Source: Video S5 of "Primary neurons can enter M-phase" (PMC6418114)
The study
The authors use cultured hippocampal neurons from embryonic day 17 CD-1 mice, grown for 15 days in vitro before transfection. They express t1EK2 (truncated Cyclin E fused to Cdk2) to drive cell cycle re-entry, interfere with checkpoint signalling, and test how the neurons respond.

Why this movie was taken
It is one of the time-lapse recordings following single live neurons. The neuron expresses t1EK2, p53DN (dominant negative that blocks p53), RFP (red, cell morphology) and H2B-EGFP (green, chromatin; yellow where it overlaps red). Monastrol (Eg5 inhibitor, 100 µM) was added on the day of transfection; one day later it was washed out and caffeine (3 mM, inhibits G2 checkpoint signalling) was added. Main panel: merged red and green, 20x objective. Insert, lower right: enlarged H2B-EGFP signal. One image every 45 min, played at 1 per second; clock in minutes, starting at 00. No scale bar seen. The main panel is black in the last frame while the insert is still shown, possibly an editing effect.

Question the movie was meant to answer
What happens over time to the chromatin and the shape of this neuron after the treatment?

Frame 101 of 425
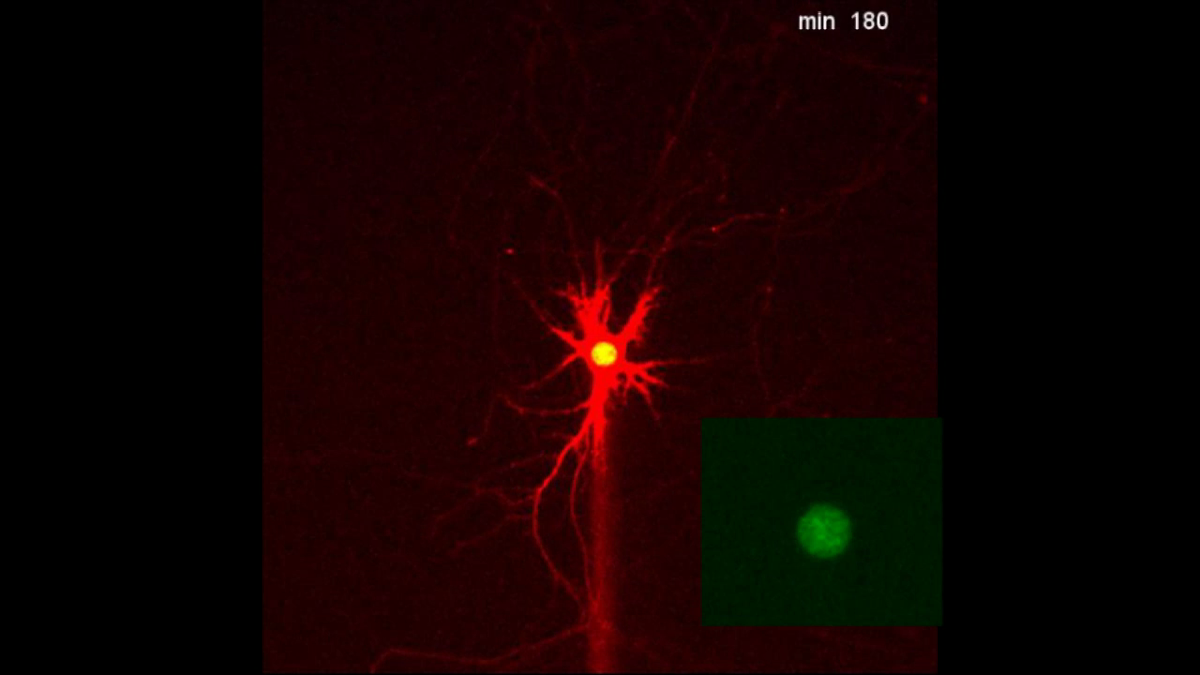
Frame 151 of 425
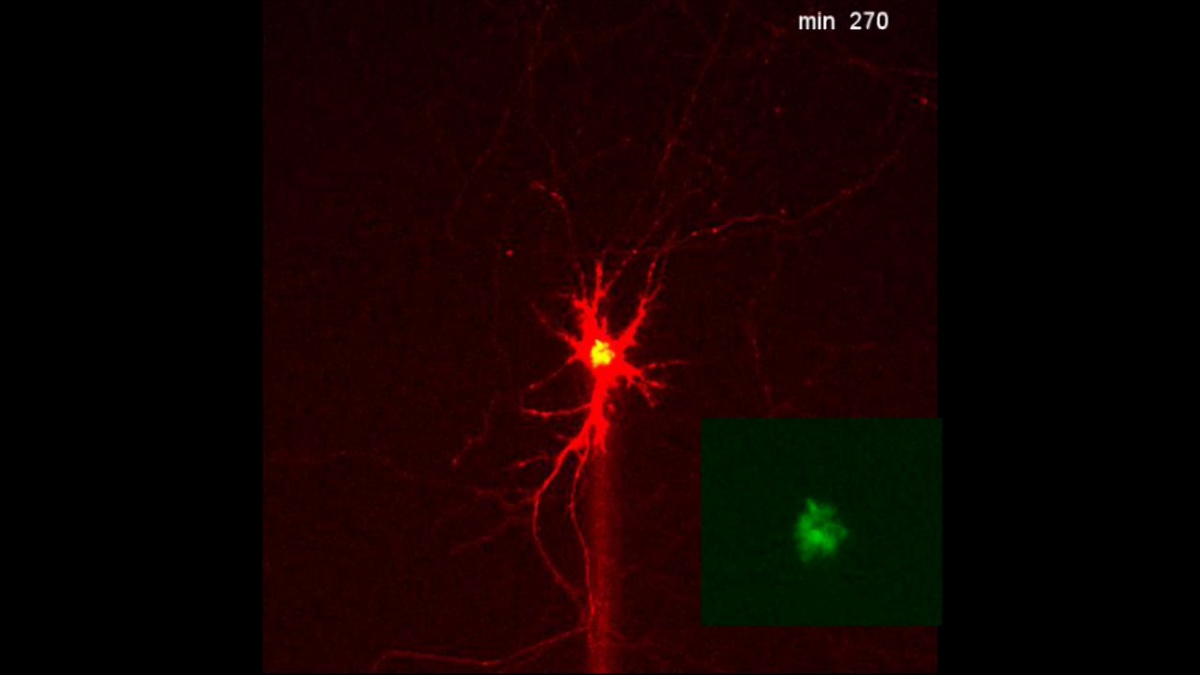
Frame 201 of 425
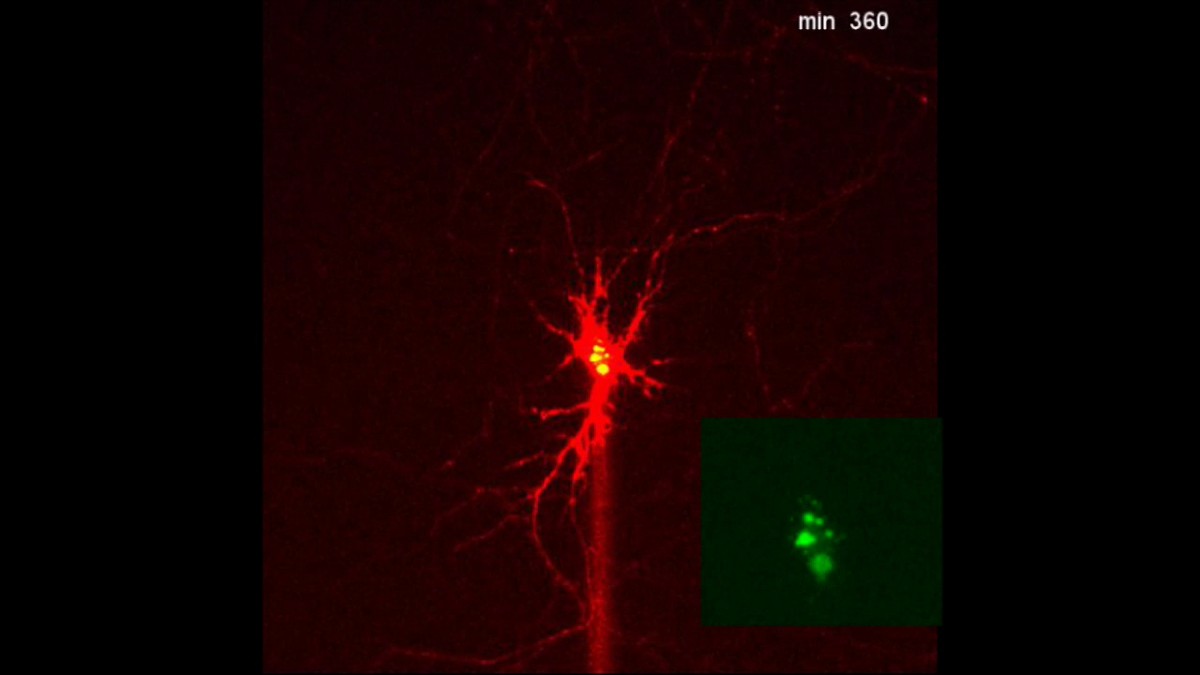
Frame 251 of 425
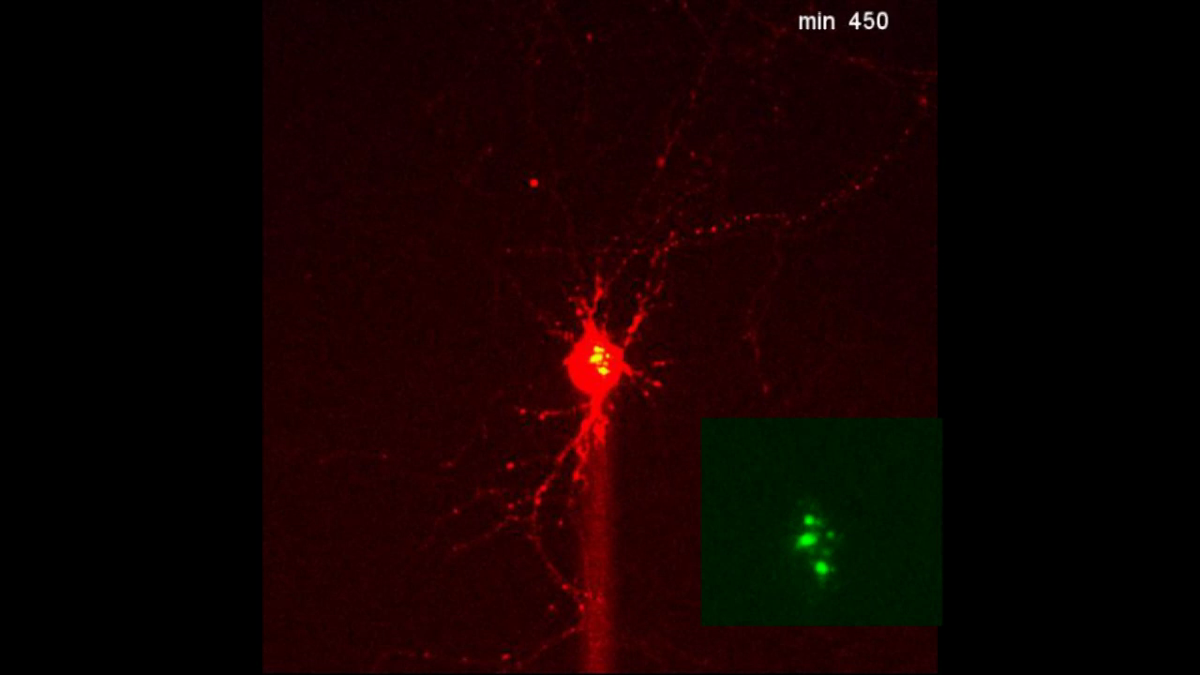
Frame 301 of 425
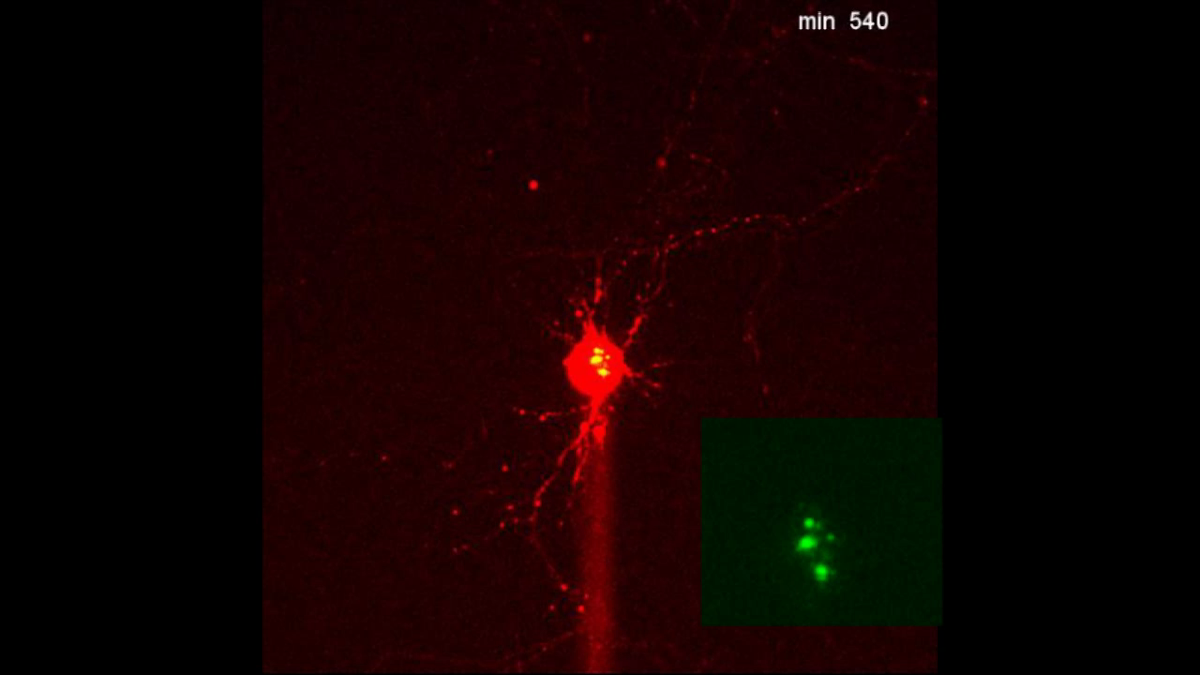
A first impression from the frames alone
One round, pale chromatin body compacts later than its neighbours in the same cytoplasm. Seen: at minute 360 most clumps are small and very bright, while the lowest is broad, round and paler. It is still paler at 405 and has become small and bright by 450. Established knowledge: chromatin enclosed by a nuclear envelope can differ in compaction from unenclosed chromatin, and micronuclei often have fragile envelopes. Inference: this body may have begun to form a micronucleus, perhaps after mitotic slippage or a faulty anaphase, before its envelope failed or death-related condensation reached it. Chromatin in one cytoplasm would then have collapsed asynchronously. Delayed apoptotic condensation of a larger piece, or a piece lying out of focus, could look similar.

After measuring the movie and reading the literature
One chromatin lump shrinks late in dying neuron
In one neuron that died after attempting mitosis, one of four tracked chromatin lumps, with about a quarter of the label, still looked broad and pale when its neighbours were compact, and became small and bright 45 to 90 minutes later; a change of focus of that lump is not fully excluded.

What is missing comes first. Whether the pale lump had an envelope, whether the death was apoptosis, and where the lump lay in depth cannot be tested: the movie has one plane, two labels and 45-min steps. The claim concerns 1 of 4 tracked clumps in 1 cell, over four real images.

The first reader saw correctly. At 270-315 min the nucleus becomes an irregular fibrous mass, consistent with prometaphase, its lower part a paler, smoother tongue. At 360 min it has broken into smooth lumps. The lowest is broad, round and pale. Its half-maximum area falls from 324 to 206 to 116 px by 450 min, its peak rises from 135 to 156 to 222, and its total signal stays near a quarter of the whole (48.7k, 43.8k, 44.0k). The middle clump, with similar total signal, stays compact at 206, 187 and 178 px; the top clump shrinks too, more modestly, from 119 to 82 px. The insert is not rescaled, and the main panel shows shrinkage from 99 to 55 px between 360 and 450.

A focus change of this one lump is a stronger rival than I first judged. Blurring its 450-min form reproduces the 405-min profile well (rms about 4), but fits the flat top and steep edge at 360 poorly (rms 10-13.5). I put focus at 20%.

The likeliest account, about 60%, is that fragments separated in M-phase condense one after another as the cell dies. Dendrites bead over the same interval. Soma growth adds little, since the core returns only to its size at 225 min. The lag is not explained by amount of chromatin. The paper's fixed apoptotic neuron has the same smooth balls (Fig. S1y), yet only 6.0% of p53DN neurons were caspase-positive, so apoptosis here is inferred.

A forming micronucleus is possible, about 17%: multinucleated neurons with unequal nuclei occur under a related treatment (Fig. 6b). But no envelope, segregation or decondensation was seen, and at most 45 min were available.

None of the five other movies opened is captioned as death after M-phase. In S4, an interphase nucleus shrank mainly in one step, one cell against one. The figures opened do not show this cell's fragments over time. The nearest paper opened, PMC2851613, already reports unequal condensation of chromatin bodies in one cell. What is left as new is the timing in a dying neuron: small, single and unexplained.

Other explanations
1. Focus or z-position of that one body, about 20% (raised). For: a single plane; near-constant integrated signal, which wide-field defocus predicts; the 405-min profile is reproduced by a blurred 450-min form. Against: neighbours are sharp at 360; best blur of the late form misses the flat top and steep edge at 360 (observed 119 at 4 px and 91 at 7-8 px; model 99-103 and 66-72); a pale lower tongue is already seen at 315.
2. Early micronucleus or re-forming nucleus that later collapses, about 17%. For: round, flat-topped, a quarter of the signal; Fig. 6b shows multinucleated neurons with rounded nuclei of unequal size at 6 and 9 h after checkpoint release, under a different treatment (TOP2alpha, MK1775, AZ3146). Against: no envelope or import marker, no segregation seen, at most 45 min between the irregular mass and the round body, no decondensing phase seen; its plateau (about 120) is above the interphase mean of about 65 (inference), though similar to interphase bright spots (peak about 133 above background at 225 min).
3. Display scaling, saturation or splicing, about 3%. Background and summed signal are steady and the main panel agrees.

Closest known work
Nearest opened: PMC2851613 (passages): HeLa H2B-GFP time-lapse under hydroxyurea; chromatin condensation and lamin B differ among micronuclei, even in one cell, according to how they formed, and micronuclei are linked to apoptosis. Same: unequal H2B compaction of separate chromatin bodies in one cell. Differs: HeLa, after anaphase, not fragments compacting one after another during death.
PMC6418114 (source, opened): same cells, death after M-phase, and the ball-like end form; no timing of fragments.
PMC6274067 (passages): review of death in mitosis versus slippage with micro- and multinuclei; no fragment timing in what I read.
Not opened, search openings only: PMC7502055, PMC8080619, PMC6465242.
Left as new: the timing of one lagging lump in one neuron dying after M-phase. Eight searches gave no exact match; title and abstract search would miss such a detail.

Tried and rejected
Per-frame autoscaling (rejected). Large loss or gain of chromatin signal as the cause (rejected within 10-15%). Whole-field focus change (rejected at 360: neighbours sharp). Defocus of the single body, Gaussian and disc models of the 450, 495 and 630-min forms: poor at 360, good at 405, so not rejected. My earlier argument that the 405-min core and shoulder speak against defocus is withdrawn. Soma swelling as a death clock: weakened. Frame noise estimate: impossible. S3 right shows condensed chromatin fragments but is MG132-treated and not captioned as dying, so it is no comparator.

